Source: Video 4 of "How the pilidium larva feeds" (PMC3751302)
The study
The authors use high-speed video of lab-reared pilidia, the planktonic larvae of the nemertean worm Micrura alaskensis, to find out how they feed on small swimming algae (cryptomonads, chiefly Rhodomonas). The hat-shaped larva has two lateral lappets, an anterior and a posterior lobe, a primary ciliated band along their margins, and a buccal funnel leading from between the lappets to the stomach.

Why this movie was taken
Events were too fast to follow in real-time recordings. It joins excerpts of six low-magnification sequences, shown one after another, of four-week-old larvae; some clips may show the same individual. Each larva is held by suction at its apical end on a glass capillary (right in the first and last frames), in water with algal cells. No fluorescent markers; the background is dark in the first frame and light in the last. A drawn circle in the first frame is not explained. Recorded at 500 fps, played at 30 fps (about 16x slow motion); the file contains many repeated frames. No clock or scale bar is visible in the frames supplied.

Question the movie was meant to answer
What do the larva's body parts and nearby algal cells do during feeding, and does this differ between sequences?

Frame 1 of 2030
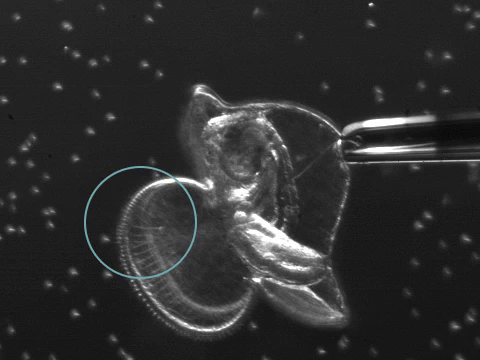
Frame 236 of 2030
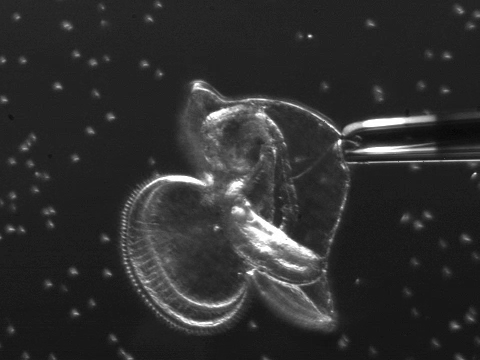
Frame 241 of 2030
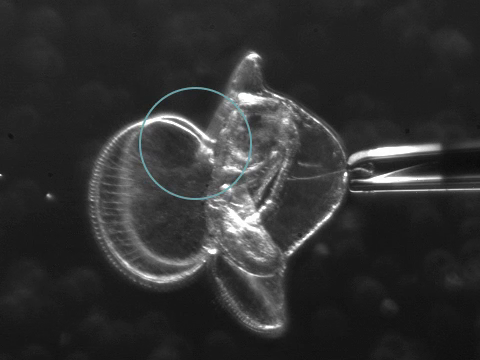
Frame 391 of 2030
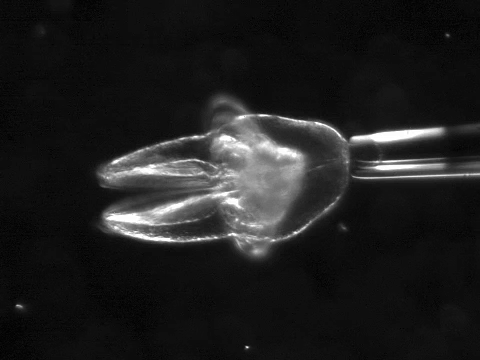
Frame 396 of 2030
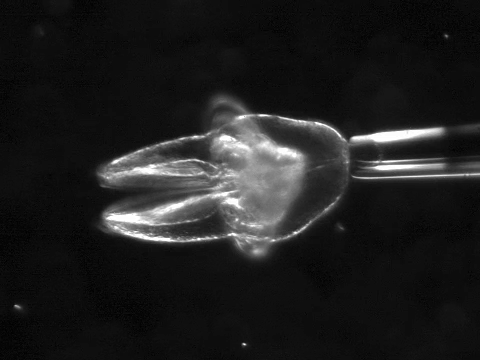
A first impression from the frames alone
The alga nearly stops outside the rim before the margin visibly bends. The first-sequence note describes the alga speeding up across the rim, then almost halting for about 16 frames while the margin keeps its shape, and only then being drawn back as the margin flattens. If muscle movement alone reversed the flow, the alga should keep drifting out until the margin moved. An earlier stop suggests that the local current fell first, perhaps because nearby cilia stopped. Other possibilities are repeated frames, the alga stopping its own swimming, movement out of the focal plane, or movement of the unseen second lappet.

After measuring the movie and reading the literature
Captured alga pauses before the larva's lappet moves
An algal cell swept past the edge of the larva's lappet nearly stops just before the lappet moves to suck it in, and nearby cilia were still beating when it slowed; the authors had already reported this pause in the same paper.

What cannot be settled comes first. No water tracer exists in these movies, so a slowed cell cannot be told from slowed water, and contact with a sensory cilium cannot be seen in the main movie.

The observation itself holds. In the first sequence an alga sweeps over the lappet rim at up to 11 px per four file frames, then slows to 3.3, 1.6, 1.4 and 0.2 px before it is drawn back. The rim beside it stays put to within 0.3 px through frame 65 and moves from frame 69. Figure 2B times these frames, giving about 8 ms per four file frames. Repeated frames are not the cause, since the ciliary wave moves on during the stall. The same order, slowing and then lappet motion, appears in 4 of 4 capture events I tracked: sequences 1 and 3, S5, and the first S8 clip. Lappet stillness was measured in three of them. Two lobe captures show no evident pause by eye and were not tracked.

The lead is shorter than the first reader thought. Striations in the lower lappet already shift between frames 61 and 65, so the near-stall precedes lappet activity by about 8-16 ms.

The proposed cause, cilia stopping first, is not supported. Beside the alga the wave advances 0.43-0.60 rad per 8 ms through the stall, against 0.53 ± 0.20 before, and ciliary motion at the S8 lappet tip is flat while its alga slows. S5 agrees, but the alga crosses the measured box. One result goes the other way: in the next rim sector the wave slows and stops by frames 61-65. By then the alga had already lost most of its speed, and the lappet was starting to shift, so this does not explain the first slowing; it does prevent ruling out arrest entirely.

What brakes the cell is open. In S5 and S8 the slowing is smooth, over about 28 and 16 ms, which suits coasting out of the stroke zone at least as well as touching a cilium. Three uncaptured cells kept half or more of their speed, against a tenth for the captured one, but a fourth fell to about a third, and the view differs.

The paper already reports the pause, in at least eight recordings, and plots about 20 ms of it in Figure 4E. It places the stall of the primary band after capture. All that is added is a limited check on the beat. Interest is low.

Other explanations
Causes of the slowing, as exclusive shares:
1. Passive loss of speed beyond the ciliary stroke zone: about 40%. For: S5 slows smoothly over about 28 ms and S8 over about 16 ms, not abruptly; uncaptured cells also slow past the tips, some strongly. Against: the three off-body passers I trust kept 0.59, 0.74, 0.49 of peak speed after four intervals, against 0.09 in sequence 1. n=3, different view, and a fourth track (peak frame 789) fell to 0.36, close to a lappet opening.
2. Contact with a non-beating sensory cilium (authors' view): about 35%. For: place of the pause. Against: gradual slowing; contact not seen.
3. Local ciliary arrest first (first reader's favoured cause): about 8%. Against: wave beside the alga steady. For: adjacent-sector slowing at 57-65; in S8 tip energy fell from 2.9 to 1.7 at frames 19-28, though the cell was then speeding up and was leaving the box.
4. Motion in depth, or the alga's own swimming or turning: about 10%. The cell does turn at frames 49-53 and goes out of focus in S5.
5. Unseen second lappet moving first, or other: about 7%.
Repeated frames as the cause: rejected.

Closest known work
Nearest, and the only paper opened: PMC3751302 (source). Same pause, order and duration, in at least eight recordings; left as new is only the check that the wave beside the cell keeps its pace, in one event cleanly by phase and one by motion energy. Not opened, abstract in search only: PMC3670813 (pilidium nerves; cited by the source for collar cells in a marginal nerve), PMC5531833 (Platynereis coordinated ciliary arrests). Actinotroch hood lift is known to me here only through the source's discussion.

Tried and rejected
Rim tracking by brightest point jumped to the drawn circle and debris; replaced by registration. First kymograph had a faulty edge; redone. Offset -7 px has no usable wave by the alga. The first S5 track was replaced by a per-frame one. An earlier judgement by eye that sequence 3 shows no stall was wrong: tracking shows slowing; steps before frame 549 in that track are on the larva and discarded. Of 16 automatic tracks of passing cells most are on the body. S8 holds repeated frames at 105-119 and 245-259, outside the stretch used. S8 clip 2: two cells look slow by eye but the lappet is moving by about frame 200, so not scored. Sequences 5 and 6 (lobe captures) show no evident pause by eye and were not tracked; sequences 2 and 4 and S12 captures were not tracked.

